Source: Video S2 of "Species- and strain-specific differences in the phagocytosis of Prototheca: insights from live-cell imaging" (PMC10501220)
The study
The authors mix macrophages with Prototheca, colourless algae that can infect cattle and humans, and film the co-cultures to follow how macrophages deal with different species and strains over time.

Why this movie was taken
It is part of the basic description of the mouse macrophage line J774A.1 with P. bovis, here strain HP41, an environmental isolate from a cow's feeder in Poland. The methods describe macrophages activated with PMA for 1 h, then given three algal cells per macrophage; no inhibitor or serum coating of the algae is mentioned for this movie. Single panel: grey transmitted-light image with LysoTracker Red (LTR) in red, a dye for acidic compartments that the authors use to score early phagosome maturation. ×20 objective, 37°C. The printed clock (h:min:s) runs from 00:00:00 to 01:00:00 over 121 frames, so about 30 s apart. Scale bar 20 µm. No cells or structures are labelled in the frames.

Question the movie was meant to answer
What happens between the macrophages and the algal cells during the hour, when, and does the LTR signal change in place or brightness?

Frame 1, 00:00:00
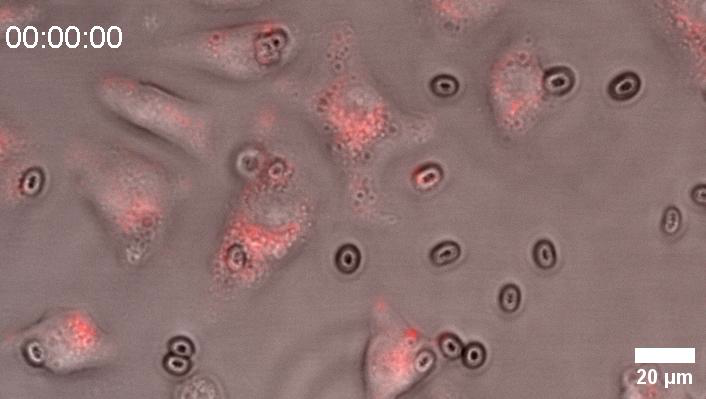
J774A.1 macrophages are sharing a dish with P. bovis, a non-photosynthetic alga whose thick-walled oval cells are here roughly 8–10 µm long, large prey for a phagocyte. Normally, surface receptors bind the algal wall, actin pushes membrane around the particle, and the sealed phagosome then acidifies as proton pumps act and it fuses with endosomes and lysosomes. LTR accumulates in acidic compartments, so a rim of LTR around an engulfed alga would suggest early maturation. The hour of filming tests whether macrophages catch and engulf these algae, and whether that rim forms or fades.

The encounter is already under way. The macrophages are spread and often elongated, with LTR-positive granules, probably lysosomes and late endosomes, massed beside the pale nucleus in several cells. Many algae still lie free, while others touch macrophages or overlap their bodies; the macrophage at the top edge already holds a cluster of about three. The central macrophage has one alga within its granule-rich cytoplasm and one at its opposite end, where another, out of focus, is probably still settling. The first looks internalised, but a single plane cannot exclude an alga lying above or below the cell. LTR granules surround it without a sharp, bright rim. One apparently free alga also carries LTR, so dye on an alga alone does not prove it is in a phagosome.

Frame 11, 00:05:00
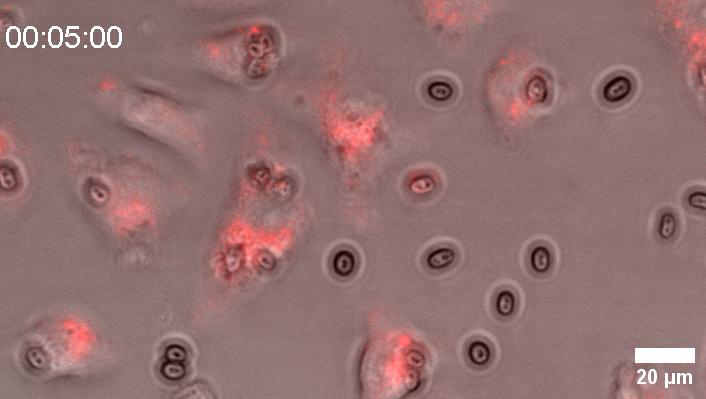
The macrophages are now taking algae aboard within minutes, so uptake starts quickly once wall and membrane touch. The upper-right macrophage had an alga against its edge; its margin overlaps the alga by 1:00, and by 2:30 the alga lies within the cell outline, with a thin membrane fringe beyond it, probably as actin-driven membrane advances around it. The lower macrophage takes the nearer of two touching algae by 1:30 and leaves the other outside. A thin process already seems to link it to the captured one, suggesting that attachment, not proximity, decides capture. A macrophage at the left edge draws an alga about 8 µm toward its LTR granules. Two more algae land on the central macrophage by 2:30 and one on the left-hand cell by 3:30, probably settling from the medium; those on the central cell then appear embedded among granules, though sealing cannot be judged in one plane.

The newly captured algae show no convincing LTR rim. Granule clusters look brighter but blurrier as focus drifts, so this is not secure evidence of acidification. The free LTR-positive alga stays labelled outside any visible macrophage.

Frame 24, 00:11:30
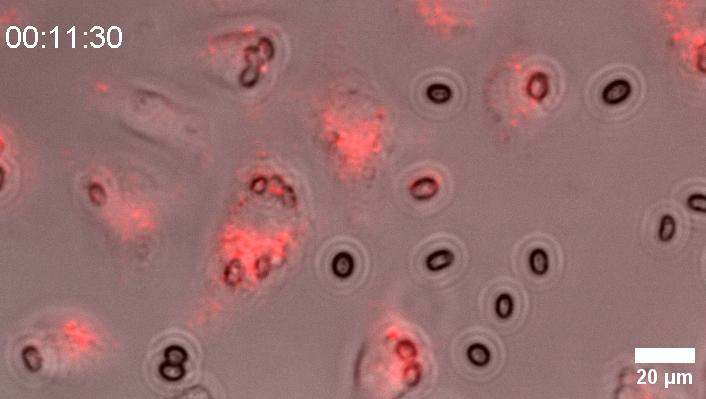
The macrophages are now mostly holding what they caught rather than catching more. I see no clear new capture, and the free algae, including one about a cell's width from the central macrophage, stay where they were. These algae barely move and no membrane visibly reaches them, so uptake probably depends on a macrophage touching its prey.

Inside the central macrophage, the algae at both ends stay on either side of the pale, probably nuclear, region. A third outline separates out between the two upper ones from about 7:00, probably an alga that had overlapped its neighbour, and a persistent LTR-positive patch lies on or against it. LTR granules also crowd against the lower pair. Lysosomes or late endosomes may be gathering at these phagosomes, but no alga gains a complete rim, and the focus shift that darkens algal walls also alters how the granules look. Acidification therefore remains unproven.

The neighbouring macrophage above and to the right draws in its lower extension and folds membrane on its upper side, showing that its cytoskeleton is still remodelling without a capture.

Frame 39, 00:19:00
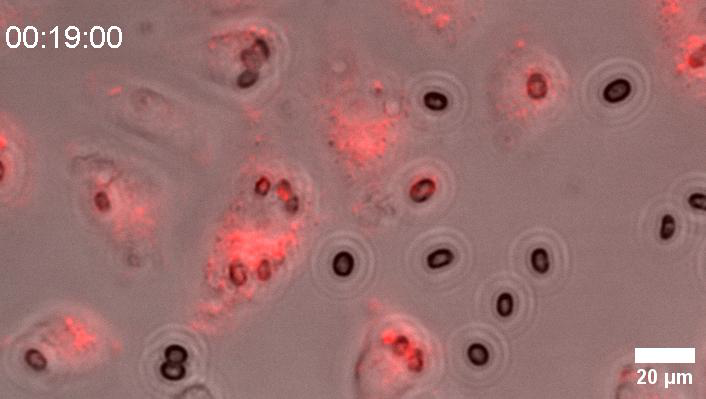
The macrophages are now probing outward again, remodelling their edges around prey they hold and near prey still free. The macrophage above and to the right of the central one pushes out a thin, ruffled sheet toward the free LTR-positive alga at about 14:00, loses it, then forms it again by 18:00. That alga turns about 20° in place while more distant free algae hold their angle, so the sheet is probably touching it. The same cell's upper side also spreads, with small clear vesicles by 19:00, and the free alga beside it jumps about 3 µm and tilts in the last 30 s, probably from a first contact. Neither alga is captured. Actin-driven ruffles, probably exploratory, can therefore bring membrane to prey.

The left-hand macrophage ruffles beyond its alga, which ends about 4 µm deeper within the cell outline.

LTR patches now lie more closely against algae in the central and lower macrophages, consistent with acidic vesicles docking or fusing there. Rims remain incomplete, and refocusing changes the contrast of the algae, so phagosome acidification is plausible but not shown.

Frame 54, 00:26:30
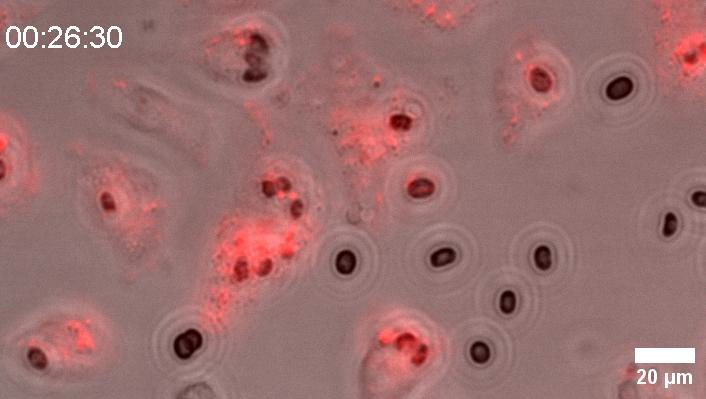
The macrophage above and to the right of the central one now captures the free alga it had nudged. The alga stays near its edge until 21:30, is pulled about 8 µm inward, nearly its own length, by 23:00, then slows beside the LTR granules. Earlier contact was therefore probably attachment, with actin-driven retraction supplying the rapid pull. A clear vesicle stays beside it, perhaps fluid taken up by ruffling. LTR over the alga rises from faint at 21:30 to strong by 23:30, while the unlabelled free algae stay dark, but it forms no distinct rim. Granules above or below could explain it, and sealing remains unproven.

The same cell's lower sheet keeps ruffling near the LTR-positive alga without taking it.

The central macrophage extends its granule-filled tail toward the paired algae, which turn and jump toward it almost entirely between 26:00 and 26:30, probably tugged by membrane too thin to see. They remain outside. Its upper algae also regroup, one moving away from its neighbour to join another, which supports their being in separate, mobile phagosomes. LTR patches persist between them without enclosing any.

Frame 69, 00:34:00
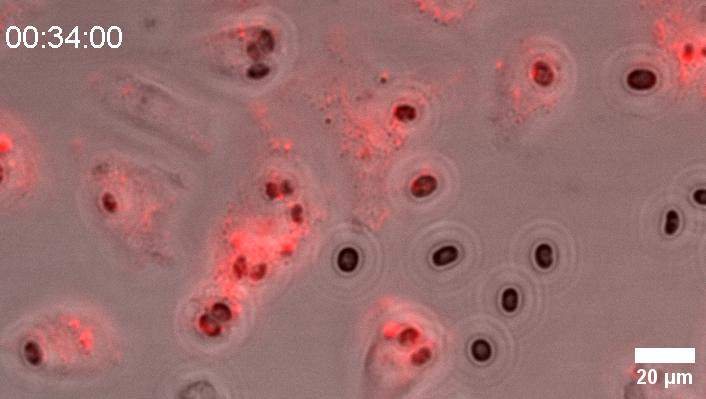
The central macrophage now hauls in the paired algae it had been tugging, this time slowly and steadily. Its granule-filled tail meets the nearer alga by 28:00, and the pair moves about 12 µm toward the cell body by 34:00, turning but staying together. This fits membrane wrapping and actomyosin pulling. By 34:00 their dark outlines have softened while nearby free algae stay sharply dark, so the pair has probably moved into cytoplasm, although sealing remains unproven.

LTR appears at the nearer alga's edge by 29:00, then below and between the pair by 31:30, and clearly over the farther alga by 34:00. Acidic vesicles probably follow the cup closely, but neither alga has a continuous rim.

The macrophage at the right edge seems to be starting another capture: a free alga turns and creeps about 7 µm toward it, probably on unseen membrane. The cell above and right of the central one keeps ruffling; its granules enter its lower sheet, but no prey is taken there.

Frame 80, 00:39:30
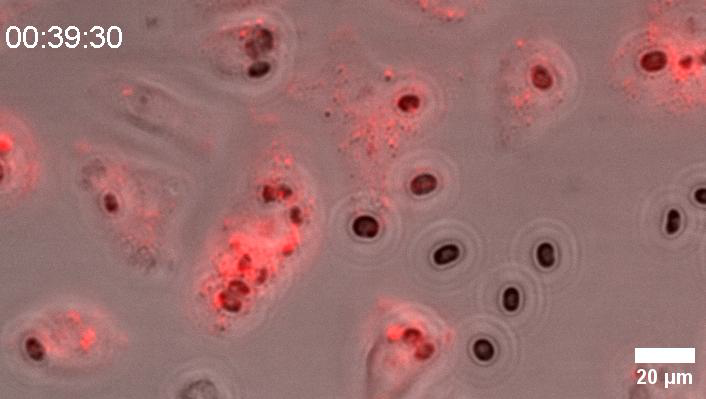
The macrophages are now completing captures and starting a new one. The central macrophage draws its paired algae about 9 µm farther in, mostly after 36:00, as its tail shortens and broadens. Cytoplasm with LTR granules now extends beyond the pair, so the cell has probably engulfed them rather than merely holding them at its tip. Acidic granules crowd the pair, but neither alga has a complete rim, so fusion with the phagosomes remains unproven.

The right-edge macrophage brings its alga about 7 µm inward while its granule-bearing cytoplasm spreads around it, which supports the earlier reading of a capture.

The macrophage above and right of the central one finally hooks prey with its lower ruffled sheet. A free alga turns and moves about 12 µm toward that sheet, mostly between 35:00 and 37:00, then nearly stalls at its edge. Membrane attachment and retraction probably caused this, but the alga's sharp outline suggests it is still outside. The nearby LTR-positive alga stays uncaptured.

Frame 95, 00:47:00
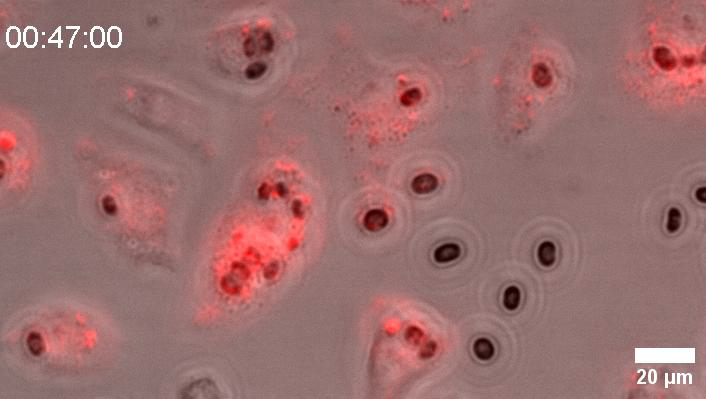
The macrophages are now drawing captured prey deeper and packing it among acidic granules. The central macrophage moves its paired algae about 5 µm farther in as its lower end rounds up, and its upper end also shortens, crowding granules against the algae there. LTR presses on the pair from most sides, but the dense granules around it hide whether either phagosome has its own rim. A clear vesicle beside the pair from about 44:00 fades by 47:00, probably a short-lived fluid vacuole.

The alga hooked by the neighbouring macrophage's lower sheet is pulled inward until about 43:00, slips back about 4 µm by 45:30, then moves in again. Such a tug suggests an elastic membrane attachment without secure wrapping. LTR granules crowd its near edge by 42:30 and flank it through the slip. By 47:00 LTR also lies over its body, so membrane may be spreading over it, though engulfment is unproven.

The right-edge macrophage brings its alga about 3 µm farther inward. The LTR-positive alga remains uncaptured.

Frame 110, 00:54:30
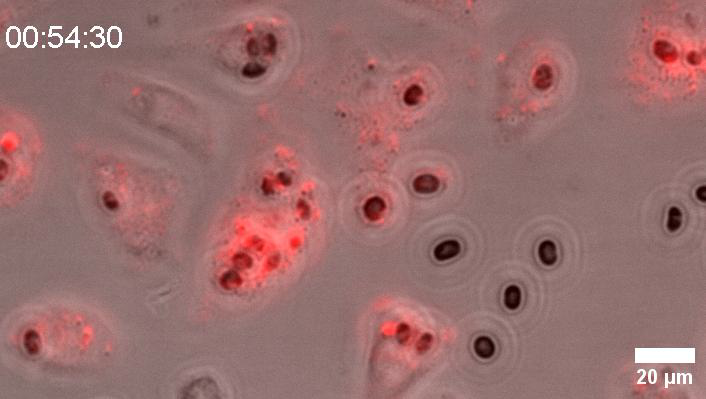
The macrophages are now rearranging prey inside their cytoplasm while one spreads around its outside catch. In the central macrophage, the paired algae stay tightly overlapped until 49:30, then separate within 30 s as the lower one shifts about 4 µm sideways, and stay apart. They are therefore not locked together, and probably occupy separate phagosomes or parts of one loose vacuole, moved by the cytoskeleton. LTR over the lower alga brightens until 49:30 and drops as it shifts, so much of that signal probably came from granules above or below. One upper alga also darts about 4 µm between 51:30 and 52:00.

In the lower macrophage, one alga moves about 3 µm gradually from about 50:00, ending against a bright LTR granule; fusion is not shown.

The neighbour's hooked alga moves about 4 µm inward, mostly by 49:30, then nearly stalls. LTR extends from its near side to every side by about 51:00, with a brighter patch at the far edge by 52:30, while nearby free algae have none. This suggests that granule-bearing cytoplasm is reaching around it, although an alga resting on that sheet could look similar.

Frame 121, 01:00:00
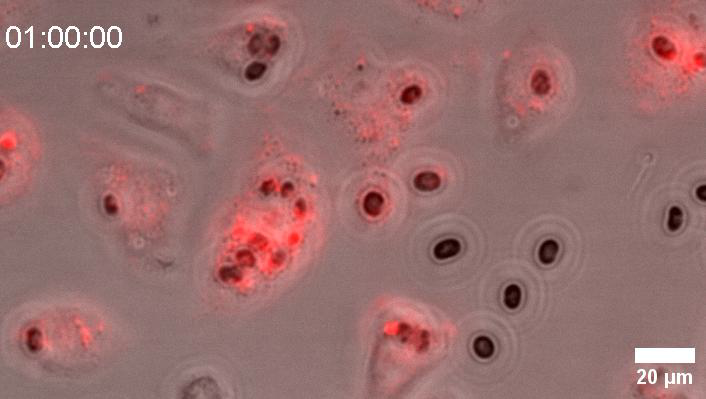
The macrophages end the hour repositioning prey and ruffling, with no new alga hooked. In the central macrophage, one upper alga drifts outward until about 56:00 and then returns about 4 µm inward, while its partner stays put, so the cytoskeleton is probably shuttling individual phagosomes rather than carrying them steadily deeper. The LTR patch between the two algae persists without enclosing either.

The left-hand macrophage pushes out ruffles at both ends from about 55:30 to 58:00, then draws most of them back by 1:00:00. Small clear vesicles lie near its edge, possibly fluid taken up by ruffling, while its alga hardly moves.

The neighbour's hooked alga moves in only about 1 µm and keeps its sharp outline, but LTR continues to surround it. The far-edge patch evens out into a halo that is brighter around the wall than over the centre, while the free unlabelled algae nearby have none. Granule-bearing cytoplasm has therefore probably closed around it, or spread beneath it; this broad halo is not a thin phagosome rim, so sealing and acidification remain unproven. Free algae beyond reach remain uncaptured, including the LTR-positive one.

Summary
Macrophages bind algal walls, wrap or pull the algae inward with actin-driven membrane, and normally acidify the sealed phagosome. Here several cells already overlapped prey at 00:00:00, and more captures followed by 05:00. After a lull, ruffling macrophages took algae that had been lying free: the neighbour of the central cell pulled one in between 21:30 and 23:00. The central macrophage tugged a pair at about 26:00, hauled it in from 28:00 and had cytoplasm beyond it by 39:30. It ended the hour with about seven apparently internal algae.

Prey then moved within cells, and the pair separated just after 49:30, probably shifted by the cytoskeleton. A separate alga, hooked from 35:00 by the neighbour's lower sheet, was tugged back and forth, but LTR surrounded it from about 51:00 to the end, so it was probably being engulfed. LTR granules, probably lysosomes and late endosomes, gathered beside many captured algae. Distant algae stayed free, and no algal growth, escape or macrophage lysis was apparent.

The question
The movie answers this partly. It clearly shows when contact, tugging and probable uptake occur: compare 00:00:00 with 11:30 for early captures, and 34:00 with 47:00 for the pair drawn into the central macrophage. LTR changes place: signal over the neighbour's alga rises between 21:30 and 23:30 as it is pulled in, and over the right-edge alga from 34:00, while free algae away from the macrophages stay unlabelled, apart from one labelled from the start. The hooked alga ends inside a broad LTR halo. Overall brightness rises mainly in the first 20 minutes, while focus shifts, so it is not a safe measure of acidification. In the companion movies, J774A.1 cells with strain HP40 and bone-marrow-derived macrophages with HP41 show clear LTR rims on some captured algae by about 20 min. Here no thin rim is resolved, but LTR detail in this movie is blurred over several micrometres, so this does not show that HP41 phagosomes fail to acidify in J774A.1 cells. Sealing also cannot be proven in one plane.

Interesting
1. LTR granules in the lower-left, left-hand and neighbouring macrophages form compact clusters at 00:00:00 but look scattered by 34:00; in the neighbour their typical distance from the cluster centre grows from about 8 to 13 µm, and keeps growing after focus steadies. Lysosomes may be moving outward on microtubules, driven by PMA or prey. Confidence is moderate, given the early focus drift. Confocal stacks with LAMP1 labelling, with and without PMA, algae or nocodazole, would test this.

2. One free alga carries LTR from the start. Its signal is highest from about 19:00 to 36:00, then falls by about a quarter, and it turns back and forth by some 40° while other free algae hold still, so ruffles probably touch it without capture. It could be damaged, have an acidic interior or altered wall, or have been expelled earlier; in macrophage phagosomes, LTR penetrates dead Candida but stays outside live cells [PMC4324242]. The label is clear; the cause is uncertain. Algae stained without macrophages, a viability dye and longer tracking would separate these.

3. The central macrophage accumulates many algae while the slender cell at upper left takes none and has weak LTR. Macrophages may differ in phagocytic capacity, or simply in chance encounters. The contrast is clear, but the cause is a guess. Tracking contacts and captures per cell across many fields, with receptor and LAMP1 staining, would test it.

